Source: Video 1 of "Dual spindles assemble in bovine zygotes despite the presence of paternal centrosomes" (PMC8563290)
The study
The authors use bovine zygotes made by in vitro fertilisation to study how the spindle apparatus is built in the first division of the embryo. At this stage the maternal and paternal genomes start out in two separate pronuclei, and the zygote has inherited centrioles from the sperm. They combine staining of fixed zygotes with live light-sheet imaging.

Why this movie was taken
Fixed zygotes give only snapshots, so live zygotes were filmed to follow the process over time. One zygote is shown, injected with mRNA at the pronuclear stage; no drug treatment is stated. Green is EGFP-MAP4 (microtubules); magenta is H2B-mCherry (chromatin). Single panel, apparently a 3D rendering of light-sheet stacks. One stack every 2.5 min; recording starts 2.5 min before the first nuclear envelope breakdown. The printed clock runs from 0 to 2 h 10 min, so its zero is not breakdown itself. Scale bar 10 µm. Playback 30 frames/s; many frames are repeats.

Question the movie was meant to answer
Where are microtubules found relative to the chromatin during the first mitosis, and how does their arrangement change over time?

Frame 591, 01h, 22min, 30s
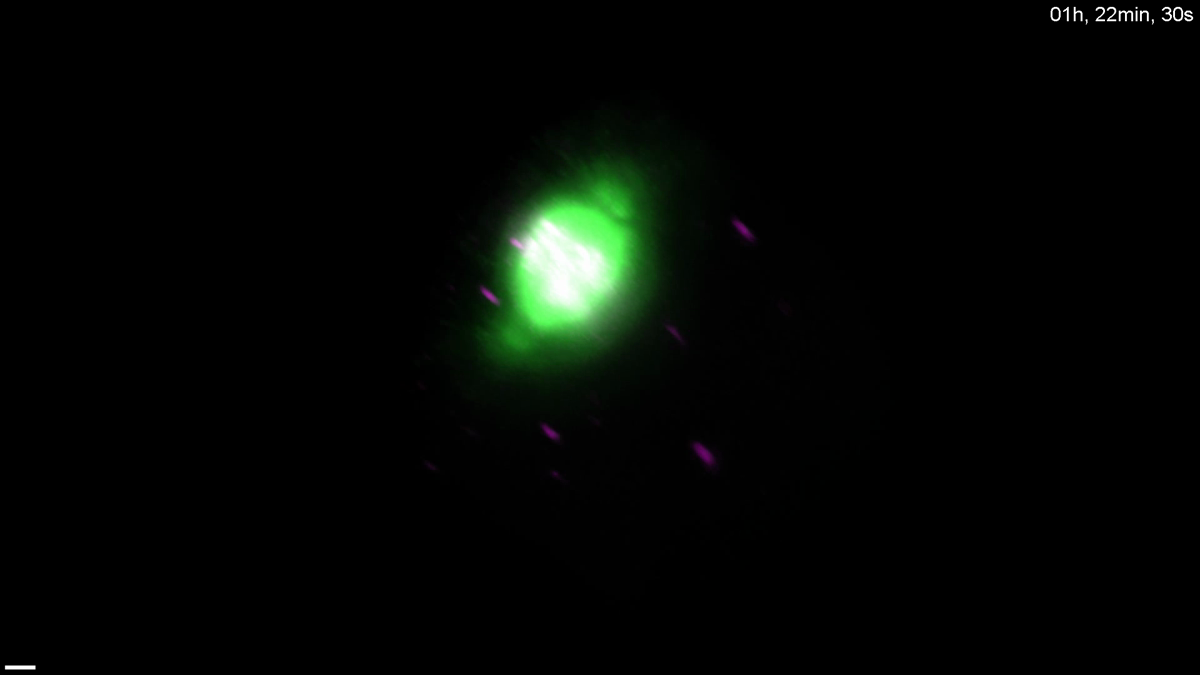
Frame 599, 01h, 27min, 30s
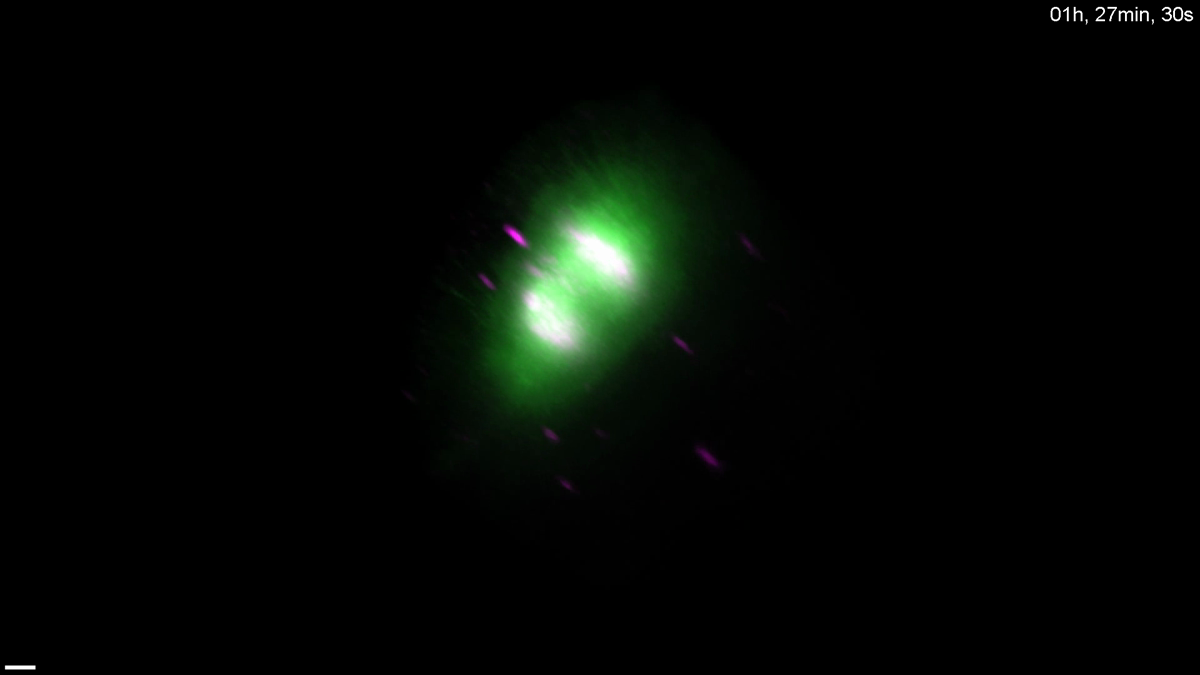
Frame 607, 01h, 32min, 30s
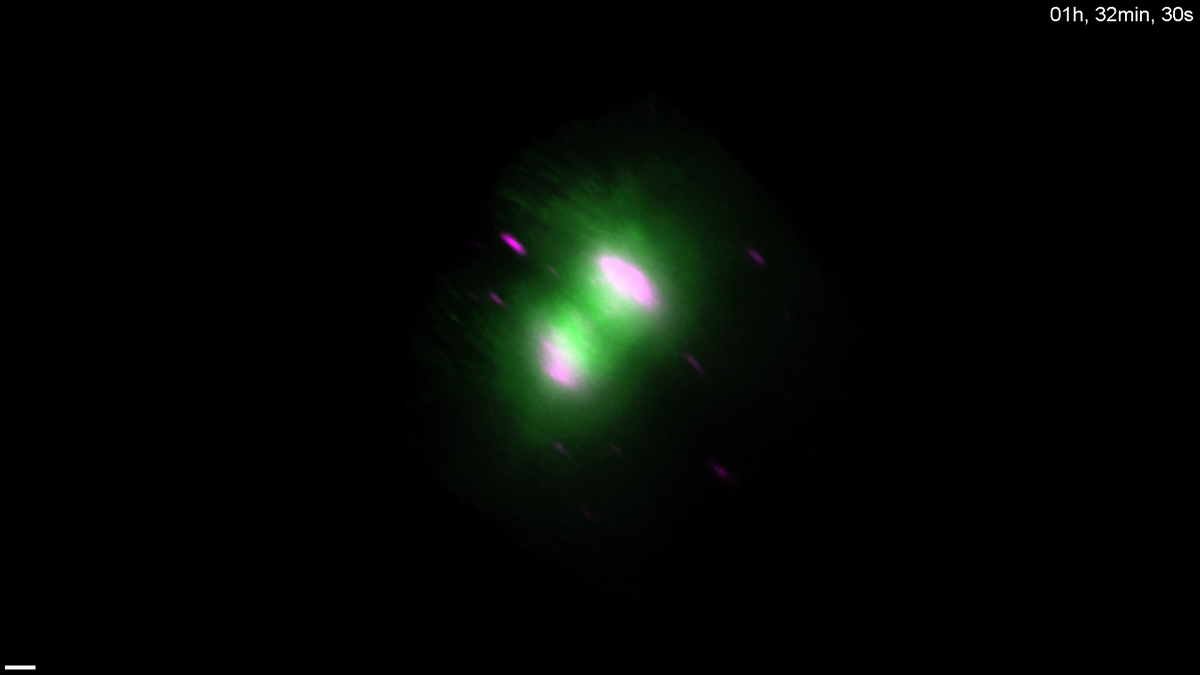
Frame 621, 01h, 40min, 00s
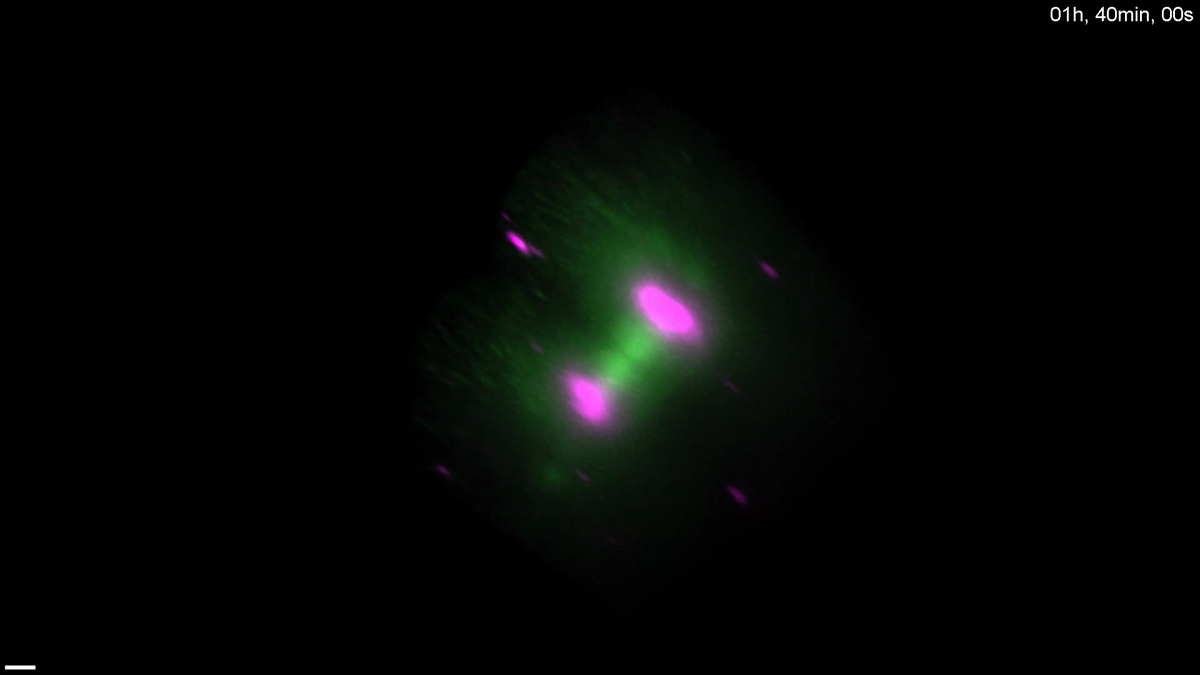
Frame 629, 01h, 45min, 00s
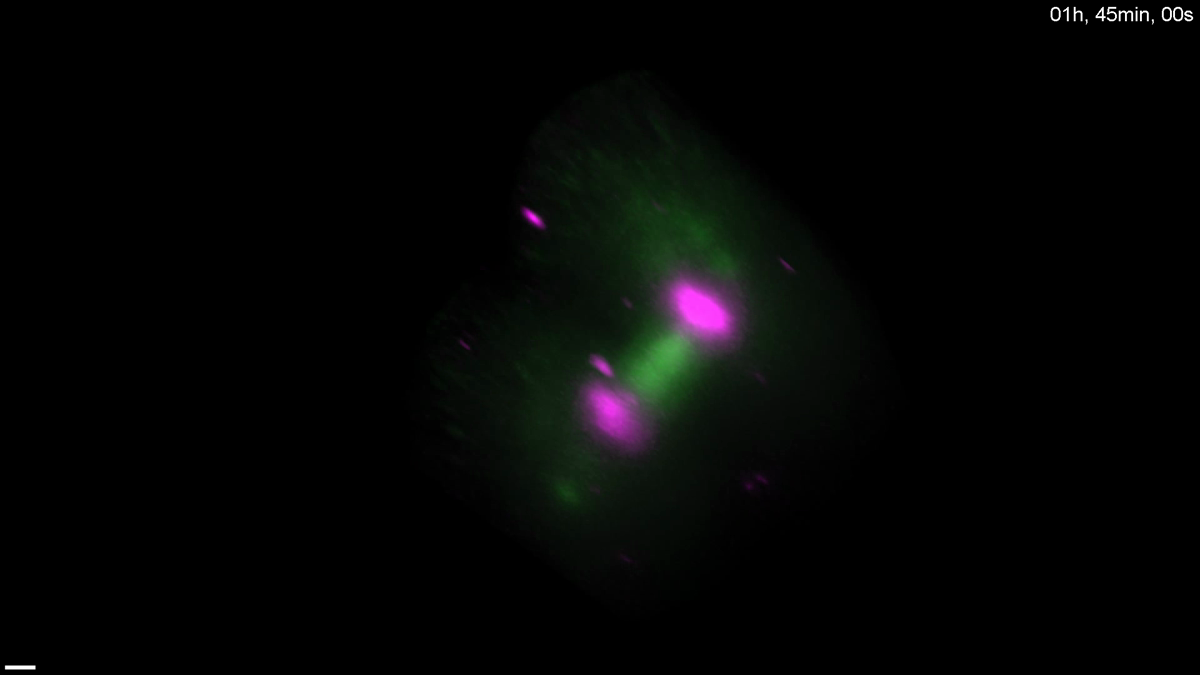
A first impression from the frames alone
Separation nearly pauses while the sets keep moving sideways together, and early elongation is one-sided. Seen: between 1 h 32.5 and 1 h 40 min the separation rises only from about 35 to 37 µm, yet both sets keep travelling in the same direction, largely across the spindle axis. From 1 h 27.5 to 1 h 40 min the set with the larger profile advances little along its own outward direction, while the other accounts for most of the elongation. Inference: the pause is not a general arrest. Forces may first relocate the apparatus and then, when it is more central, pull the sets apart at about 44 to 88 µm. Aster geometry could set this switch. Midzone resistance that later breaks is another explanation.

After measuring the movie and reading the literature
Slow-then-fast chromosome separation repeats; most sideways motion is shared
In two of two cow zygotes that could be measured the chromosome sets separated slowly and then fast, but only one showed a large joint sideways shift, most of which was shared with other bright specks in the embryo, so a sideways relocation is not shown to be the switch.

The proposed cause could not be tested: neither 3D tracks nor cutting experiments are available, and everything below is measured in projection, in two zygotes.

After anaphase onset the two chromosome sets first move apart, slow down, then separate fast into the daughter cells. The first reader saw the slow stretch, noticed that both sets meanwhile slid sideways together, and proposed that the apparatus is relocated first and pulled apart once central.

The slow stretch is there but overstated. Separation grows from 33.1 to 38.1 µm between 1h32.5 and 1h40, not 35 to 37, and never stops; from 1h45 to 1h55 it grows about five times faster. The sideways travel is real in the image, about 35 µm between 1h27.5 and 1h42.5. Before 1h40 nearly all outward movement belongs to the lower set.

What moves? Specks away from the chromosomes shift the same way and account for about 22 of the 35 µm. Over the first seven intervals the steps correlate at 0.95-0.96, but over all nine, including noisy late ones, only at 0.40-0.57. The direction also lies close to the streak of the specks, which I infer to be the poorly resolved detection axis. Most of the travel is therefore probably a shift, deformation or depth change of the embryo. It is not rigid drift: a speck at the upper-left notch stays put and 12-13 µm remain unshared. One-sidedness also survives: relative to specks, the lower set moves 7.6-8.1 µm against 2.4-3.0 by 1h40, and 14.4-15.4 against 1.8-2.9 by 1h45. That part of the observation stands, within the limits of 4-8 specks of unknown depth.

In Video 2, with another microtubule marker, separation slows between 29 and 35 µm for 17.5 min and then accelerates about sixfold, with only about 3 µm net sideways motion in the slow stretch. So the two-speed course is seen in 2 of 2 zygotes and the large sideways travel in 1 of 2. Relocation along the line of sight would be missed there. In the main movie, sideways travel continues through the first fast steps.

A notch deepens on one side from about 1h32.5-1h35, by eye, and later the midzone lags on the far side. Displacement by one-sided furrowing is my inference. A midzone brake remains possible.

The source paper analyses assembly up to 20 min and shows one anaphase frame of this zygote. Changing anaphase speeds are known in zebrafish and slow-fast elongation in Ustilago. What is left is a modest bovine case; the relocation switch is not supported.

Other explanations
These are not all mutually exclusive.

1. First reader's model: relocate, then pull when central. 10%. For: order of events here, residual of about 12 µm against specks, persistent one-sidedness. Against: Video 2 accelerates without a comparable projected shift (0 of 1); here sideways motion continues through the first two fast steps. Centrality is untested: the imaged volume is clipped, so no usable cell centre.

2. Midzone brake that gives way. 20% as a contributor. For: a compact midzone bridges the sets in the slow phase; its green peak falls from 195 (92.5 min) to 107 (110 min). Against: display green also falls with spreading and depth; the bridge is still seen when the fast phase starts. Untested by perturbation.

3. Axis tilt fakes the pause. 10%. Uniform separation from 1h27.5 to 2h10 would give about 48 µm at 1h40 where 38 is seen, needing about 37 degrees of temporary tilt (inference). Against: near-constant projected angle and a similar course in the second zygote. Not excluded without 3D.

4. Pure stage or focus drift explains the sideways motion. 15%. For: shared steps, direction near the inferred detection axis. Against: static notch speck; the pair moves about 1.5 times as far as the specks.

5. Saturation or repeated frames. Under 5%: repeats removed by clock; thresholds agree on the trend.

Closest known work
Nearest opened: PMC11821524 (passages): in zebrafish cleavage-stage embryos chromosomes move at distinct velocities in anaphase A and B; anaphase B is linked to dynein-dependent cytoplasmic flow and scales with cell size. Same: speed changes during separation in a large embryo cell, with moving cytoplasm. Different: fish; no slow stretch or sideways travel in the passages read. Left as new: only the projected separation time course in two bovine zygotes, with its slow stretch at about 29-38 µm.

PMC7759381 (passages): post-anaphase asters in frog eggs and extract move apart with the surrounding cytoplasm. Different: frog, no chromosome separation curve in passages read.

PMC5192431 (passages): review; most spindles elongate at one rate, some at two (slow then fast in Ustilago, midzone then cortical dynein). Different: fungus.

PMC11199590 (passages): live human zygotes; spindle elongates and forms a midbody; no separation phases in the passages read.

PMC1853238 (passages): Plk1 needed for anaphase B and furrowing in cultured cells; not embryo.

Seen in search only, not opened: PMC12013513 (unilateral furrow, C. elegans zygote), PMC5945782 (live H2B-mCherry bovine embryos).

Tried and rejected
Single relative threshold merged the sets or picked a speck before 1h32.5 (frames 595-603); replaced by a multi-threshold tracker. Cell centroid and furrow edge from a fixed green threshold rejected: MAP4 glow and the clipped volume move the outline. First speck linking gave a smaller shared sideways shift, about 20 µm over six steps; repeated with mutual nearest neighbours and three thresholds (22-23 µm). Speck medians after 1h45 are noisy and even opposite in sign to the pair; reported, not used for the main claim. Midzone position after 2h00 rejected: peak signal 22 or less. Videos 3-5 rejected as replicates after viewing. Simple image-frame claim that one-sidedness reverses at 1h40 dropped: it disappears relative to specks.

